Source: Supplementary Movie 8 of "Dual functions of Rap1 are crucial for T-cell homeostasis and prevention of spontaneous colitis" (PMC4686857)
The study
The authors ask what the small GTPase Rap1 does in the adhesion of T cells to vessel walls and in their traffic to lymph nodes and gut, using mice whose T cells lack Rap1a and Rap1b, and flow-chamber assays.

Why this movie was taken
It is one of a pair comparing control (Rap1 f/f, the companion movie) and Rap1-/- effector/memory-type CD4+ T cells; this one is Rap1-/-. The cells were made by culturing naive mouse CD4+ T cells under TH17-polarizing conditions. They are infused through a flow chamber over a dish coated with purified MadCAM-1, the gut-vessel ligand of integrin α4β7. The methods give a shear stress of 2 dyne/cm2, 37 °C, and phase-contrast imaging through a 10x objective, with a stated recording interval of 3.3 ms; the interval between frames of this file is not confirmed. Single greyscale panel, no fluorescent marker, no printed clock or scale bar. The caption does not say whether the chemokine CXCL10 was present.

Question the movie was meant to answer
How do Rap1-/- T cells move and interact with a MadCAM-1 surface under flow?

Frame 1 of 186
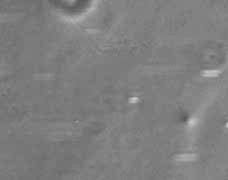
Effector/memory CD4+ T cells lacking Rap1 are being carried over purified MadCAM-1, the ligand that gut venules display to capture lymphocytes through integrin α4β7. From other work, α4β7 can tether and roll a T cell on MadCAM-1 without a selectin, because its bonds form and break quickly under load. Rap1 is thought to act on this in two opposite ways: its GTP form, with talin and other effectors, pushes the integrin toward high affinity for firm arrest, whereas its GDP form in unstimulated cells restrains rolling through the kinase LOK and ERM phosphorylation, and holds α4β7 in a low-affinity shape [PMC7413538]. Losing Rap1 could therefore weaken arrest, release rolling, or both. With no endothelium and no selectins on the dish, and drag from the 2 dyne/cm2 flow, the experiment asks which steps the integrin manages without Rap1.

At this moment the cells seem to be in different states of contact. Several phase-bright cells are drawn into long streaks along one axis, as expected if they travel a good distance during a single exposure, so they are probably free in the stream or barely touching. One cell near the middle is much more compact, and another sits at the edge, so these are candidates for braking on MadCAM-1. A single frame cannot show whether they are rolling, briefly tethered or stopped, nor the direction of flow.

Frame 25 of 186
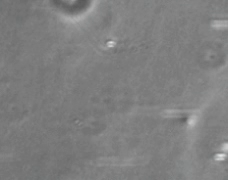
One T cell now shows the clearest braking so far, but its hold on MadCAM-1 weakens instead of maturing into arrest. It enters upstream as a crisp round cell and almost stops at frames 8–10, moving less than a tenth of its width per frame. It then rolls on along a straight path at about two-thirds of a width per frame, and by now has sped up to nearly two widths and blurs along the flow. Its slow passage fits rolling, with α4β7 bonds forming at the front and breaking at the rear. Acceleration under the same drag suggests that fewer bonds now carry the load, although patchy ligand could also explain it.

Flow runs from the slow cell's entry side to the opposite edge. The compact middle cell I flagged earlier never stopped: it swept out of view, as did the edge cell. Similar compact cells cross several times faster than the roller, so they are probably close to the wall with little or no bonding, while the longer streaks are faster still. No cell arrests here. Losing Rap1 has therefore probably not abolished integrin contact, but these few cells cannot show whether contact is weaker or stronger than normal without the control.

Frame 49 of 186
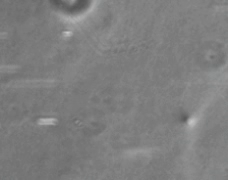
Rap1-deficient T cells keep streaming over the MadCAM-1 without stopping, and the clearest sign of contact is only partial braking. The crisp cell seen in the upper part of the field at the last note continues downstream at a nearly constant speed until it reaches the edge. A slightly blurred cell behind it on the same path covers almost twice the distance in the same time and closes the gap. Two later compact cells, on different paths, match that faster speed.

Such a shared speed is what drag would impose on cells near the wall with few or no bonds. The slower cell may be making brief α4β7 contacts that break before others accumulate, but travelling closer to the surface would also slow it, so this is not secure evidence of rolling. No cell pauses or arrests in this interval. The two compact cells now upstream have just appeared, so their contact is unresolved. Unhindered passage is not in itself a sign that Rap1 loss weakens capture; cells that carry Rap1 may pass just as freely, and only the control can tell.

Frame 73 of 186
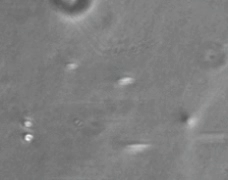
One Rap1-deficient cell now brakes almost to a standstill on MadCAM-1, the strongest hold so far. It appears at the upstream edge near frame 57, jumps about a cell width at frame 60, slows to about a fifth of a width per frame, slips most of a cell width at frame 65, and since then has crept only about an eighth of a width. The force opposing drag has evidently risen in steps, most simply because α4β7 bonds formed faster than they broke. A second crisp cell follows on a neighbouring path and is now level with it, having moved several times slower than the fastest compact cells. It is probably tethering or rolling, but has not been seen to stop.

Near-arrest is therefore possible in this population, at least briefly. α4β7 may hold without Rap1, helped by dense ligand or other activators of talin and kindlin, or because an inhibitory effect of inactive Rap1 is gone; a surface irregularity or residual Rap1 in this cell could also explain it. Both compact cells left unresolved at the last note were swept away, and most cells still stream past. How long the first cell holds will separate a transient tether from firm arrest.

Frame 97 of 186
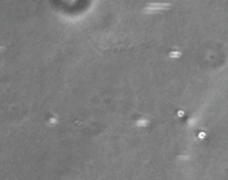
The strongest hold on MadCAM-1 proves to be a transient tether, because the near-stationary Rap1-deficient cell stays put for about 20 frames more and then lets go. A blurred cell overlaps it at frame 93, and from the next frame it starts to move, speeding up over four frames to more than one and a half cell widths per frame. By the current frame the original site is empty, and the cell lies about three cell widths downstream. Its few α4β7 bonds probably failed one after another under load, perhaps helped by a collision or the flow disturbance of the passing cell, though spontaneous failure is equally possible.

Two other cells brake and release repeatedly. The second crisp cell moves in bursts, from nearly two cell widths per frame down to about a third of a width, around frames 75 and 96. A newcomer on a neighbouring path enters at two to three widths per frame, nearly stops at frames 88–91, at about a fifth of a width per frame, then accelerates again. Both are probably rolling unevenly as bond number fluctuates. Without Rap1, capture and near-stops seem possible in several cells, but none of the holds resolved here becomes lasting arrest; patchy ligand remains an alternative.

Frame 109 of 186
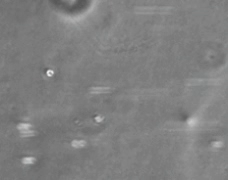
The Rap1-deficient cell that had just let go of MadCAM-1 is caught again, so losing one tether did not end its contact. It travels about five or six cell widths, then brakes abruptly and, over the last eight frames or so, creeps only about half a cell width. Its α4β7 probably rebinds while the cell still skims the surface, with slow slippage as single bonds fail and others replace them. It stops beside faint marks on the dish, so denser ligand or a physical snag could also explain the hold.

The two crisp cells downstream fail to hold and leave the field. The upper one slows almost to a stop, then accelerates steeply after a fast cell passes close by; flow disturbance may have helped, but that is a guess. Other cells cross near the wall at almost constant speed, as drag alone would produce. A newcomer upstream moves at less than half their speed and sharpens, so it may be starting to brake. Without Rap1, re-tethering looks possible, but firm arrest is still unproven.

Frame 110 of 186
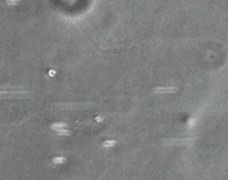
The upstream newcomer has now braked in earnest, probably as α4β7 bonds take over much of the drag. In this one-frame step, that crisp cell advances only about a quarter of its width, while blurred cells near the wall cover roughly four cell widths, some fifteen times farther. Its residual motion fits slow rolling, with bonds at the rear failing as new ones form ahead, but one step cannot separate steady rolling from a brief tether. The re-tethered cell downstream does not measurably move, so its hold persists.

Three or four other cells, including a pair travelling side by side, share nearly the same speed, and a streaked cell goes about twice as fast. That shared speed is what drag alone would impose near the wall, so contact with MadCAM-1 does not slow every Rap1-deficient cell. Marked braking and unhindered passage thus coexist here, perhaps from differences in α4β7, wall contact or local ligand.

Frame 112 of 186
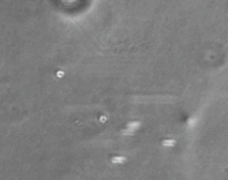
The re-tethered Rap1-deficient cell slips on MadCAM-1 just after two cells sweep past. It stays put as the pair comes up beside it, at least overlapping in projection, then jumps about half a cell width in the next frame. It also changes from an irregular profile to a round ring, so it has probably pivoted or settled into a new position. Contact or a brief rise in drag may have broken some α4β7 bonds, leaving others or new ones to hold it, but random bond failure could coincide.

The upstream cell's braking is already loosening: its step roughly doubles, though it remains five to six times slower than the lone cells near the wall. This fits uneven rolling with fluctuating bond number. The lone cells keep a constant speed, whereas one of the pair moves about a quarter faster and overtakes its partner, correcting my shared-speed reading; it may ride higher in the shear, or the two may be a tumbling doublet.

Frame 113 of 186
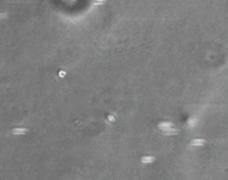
The re-tethered Rap1-deficient cell slips again on MadCAM-1 without clearly breaking free. It moves about a full cell width in this frame, twice its last jump, and its ring gives way to a tilted bright profile, so it has probably pivoted as some α4β7 bonds fail. The pair that passed it is already well downstream, so continuing contact cannot explain this larger slip. Bond failure under steady drag is more likely, with the cell then carried onto fresh ligand. It covers less than a third of the distance of the lone cells near the wall, so some bonding or surface contact probably remains, and one step cannot tell a slip between holds from the start of release.

The upstream cell again slows to about a quarter of its width per frame, which supports uneven rolling and suggests that new bonds replaced lost ones. The trailing member of the passing pair now leads; this second apparent change of lead favours a tumbling doublet over a steady height difference, although blur makes their identities uncertain.

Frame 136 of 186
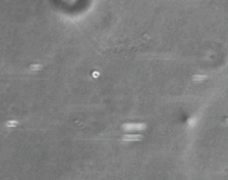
One Rap1-deficient cell keeps rolling on MadCAM-1 while its neighbour grips twice more and then lets go. The upstream cell stays crisp and advances about four to five cell widths in 23 frames, close to twentyfold slower than the earlier lone cells near the wall. It slows from about half a width per frame to almost nothing at frames 119–122, then creeps on unevenly, as expected if α4β7 bonds keep turning over without building to arrest. A streaked cell passing close beside it does not dislodge it.

The slipping neighbour stays in place until frame 116, moves nearly two cell widths just as a lone cell passes close by, and then almost stops again from frame 119 to 129. A fast cell crosses its position at frame 126 without freeing it. From frame 131 it accelerates to two widths per frame or more, blurs and runs to the downstream edge, so its remaining bonds have probably failed, with no obvious trigger. Rolling and repeated gripping are thus sustained without Rap1, but still no durable arrest; what this owes to Rap1 loss needs the control.

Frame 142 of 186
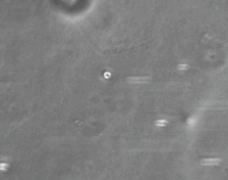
The rolling Rap1-deficient cell is losing its grip on MadCAM-1. It advances about one and a half cell widths over six frames, and its steps at least double, from roughly a sixth to over a third of a width. The cell stays sharp and remains about ninefold slower than the lone cells near the wall, down from about twentyfold. Fewer or shorter-lived α4β7 bonds probably now share the drag, so contact is weakening without full release.

A lone cell overtakes it on a track about one cell width away without slowing appreciably. Ligand there is probably similar, which modestly favors a difference in wall contact or α4β7 state over patchy coating. The faster rolling follows this pass, but a disturbance cannot be separated from random bond loss. Free cells at different speeds all take a step about one-third shorter before frame 141, so that step reflects uneven frame timing, not simultaneous braking. No cell arrests.

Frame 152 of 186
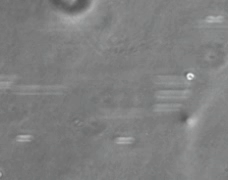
The rolling Rap1-deficient cell nearly breaks free of MadCAM-1 and then recaptures itself a few frames later. Its steps lengthen from about half a cell width per frame to about two and a half by frame 147, roughly 70% of the speed of a lone cell near the wall, and its image blurs along the flow. It is crisp again by frame 149, advancing about half a width per frame, and its latest step is only about a quarter. The lone cell keeps an almost constant speed meanwhile, so the surge and braking belong to this cell rather than to a change in flow.

Most simply, α4β7 bonds fell to very few or none, but the cell stayed close enough to the dish for new bonds to form. Uneven ligand could do the same.

Several much faster cells then stream past, some close by, without dislodging it. Re-tethering without Rap1 thus recurs in a second cell, still without arrest. A compact cell just entering upstream is unresolved.

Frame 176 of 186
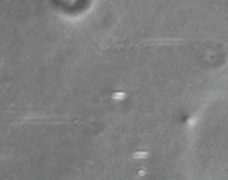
The recaptured Rap1-deficient cell tightens its hold on MadCAM-1 almost to a stop, then loses it. It creeps only about a fifth of a cell width from frame 152 to 160, so enough α4β7 bonds probably formed to carry nearly all the drag. It lets go at frame 161, reaches about two and a half widths per frame and leaves past the downstream edge by frame 164. A fast cell passed about two cell widths away at frame 160, but disturbance cannot be separated from spontaneous bond failure.

Another cell near the upstream edge is captured abruptly: it enters at lone-cell speed, is crisp and slow by frame 159, and barely moves for a frame or two before creeping on. At frame 163 a blurred cell reaches it from behind, and in the next frame both seem to run on as one elongated body, so a collision probably helped break its bonds.

The compact cell left unresolved upstream repeats the cycle. It nearly stops twice, around frames 157 and 163–165, then accelerates within about six frames to one and a half widths per frame and keeps that speed, about a third that of lone cells near the wall. Near-stops thus recur in several cells without Rap1, yet none has become durable.

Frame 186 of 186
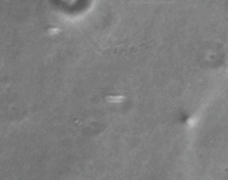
The slow Rap1-deficient cell leaves still braked by MadCAM-1, without surging free or arresting. It stays compact, moves at a nearly steady one and a half cell widths per frame and passes the downstream edge after frame 183. Its earlier near-stops suggest that α4β7 bonds still slow it, now forming and breaking in near balance, but a purely unbonded cell skimming very close to the dish could also move steadily. The small dip in its speed before frame 181 is shared by a faster cell, so it reflects uneven frame timing.

The other cells travel about two to four times faster, most at constant speed. A newcomer upstream moves at about half the speed of its neighbour, but that is simply the usual speed of lone cells near the wall here, so it shows no sign of braking; the neighbour probably rides higher in the stream.

Across this movie, Rap1-deficient cells appear able to tether, nearly stop, roll and re-tether, yet no hold lasts. Comparison with control must show whether Rap1 normally stabilizes such contacts or restrains them.

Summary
T cells drift along the wall under flow, and α4β7 bonds to MadCAM-1 oppose drag. How far a cell slows depends on how fast bonds form, fail and are replaced. From other work, active Rap1 promotes high-affinity α4β7, while inactive Rap1 restrains rolling through LOK and ERM phosphorylation and keeps the integrin in a low-affinity state [PMC7413538]. Most of these Rap1-deficient cells pass without stopping. Seven clearly brake, of which six nearly stop. The first nearly stops at frames 8–10, then rolls off. The second holds from frame 65 to 93, releases, is caught again at 101–111, slips, grips at 113–116 and 119–129, then leaves. Two more roll in bursts at about 68–103, one nearly stopping at 88–91. A fifth rolls from about frame 109, nearly breaks free at 147, brakes again by 149, almost stops at 152–160 and is gone by 164. A sixth is held at 159–163, and a seventh nearly stops at about 157 and 163–165, then leaves still slow after 183. The likeliest reading is α4β7 bonds turning over without lasting stabilization.

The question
Rap1-deficient cells mostly stream over MadCAM-1, but a clear minority tether, roll unevenly, nearly stop, release and often re-tether; no hold becomes durable. The companion control movie shows the same dish region, recognizable by its surface marks, with a similar number of compact cells, yet no control cell stays in one place for even three frames. Two control cells slow to under one cell width per frame, and one at the field edge rolls at about half a width. In this pair, losing Rap1 therefore goes with more braking, not less. That fits reports that Rap1-deficient effector/memory cells roll and arrest more on MadCAM-1 [PMC7413538], and with them the idea that Rap1 normally restrains early contact. The missing firm arrest cannot be blamed on Rap1 loss, because the control cells do not arrest either. Limits: one short movie each, few braking cells, unknown chemokine status and no molecular readout. The frame interval is also uncertain: at 2 dyne/cm2 a free cell near the wall should move somewhat under 1 mm/s, so three cell widths per frame suggest roughly 30 ms rather than 3.3 ms, and the longest hold would then last about a second.

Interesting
First, released cells are recaptured (frames 97–101, 116–119 and 147–149). They may stay within bonding distance after losing most bonds, so failed arrest need not end contact. I am confident of the motion, less of the cause. Tracking at higher speed with α4β7 or MadCAM-1 blocked would test it.

Second, cells on neighbouring paths behave very differently: near frame 142, one rolls while another passes about one cell width away, several times faster. Because the control cells cross the same region without stopping, patchy ligand or surface snags alone do not easily explain the holds, though one control cell slows about a cell width from where a Rap1-deficient cell gripped repeatedly. Differences in α4β7 shape, microvillar contact or height above the dish are alternatives. Labelling active α4β7 and phosphorylated ERM per cell, on a dish with mapped MadCAM-1, would separate these.

Third, several slips and releases follow close passage of another cell (frames 93–94, 111–112, 116–117 and 163–164), hinting that neighbours can break weak tethers. Confidence is low to moderate, because other passes, as at frame 126, dislodge nothing. Comparing release rates at different cell densities, with shear held constant, would test it.

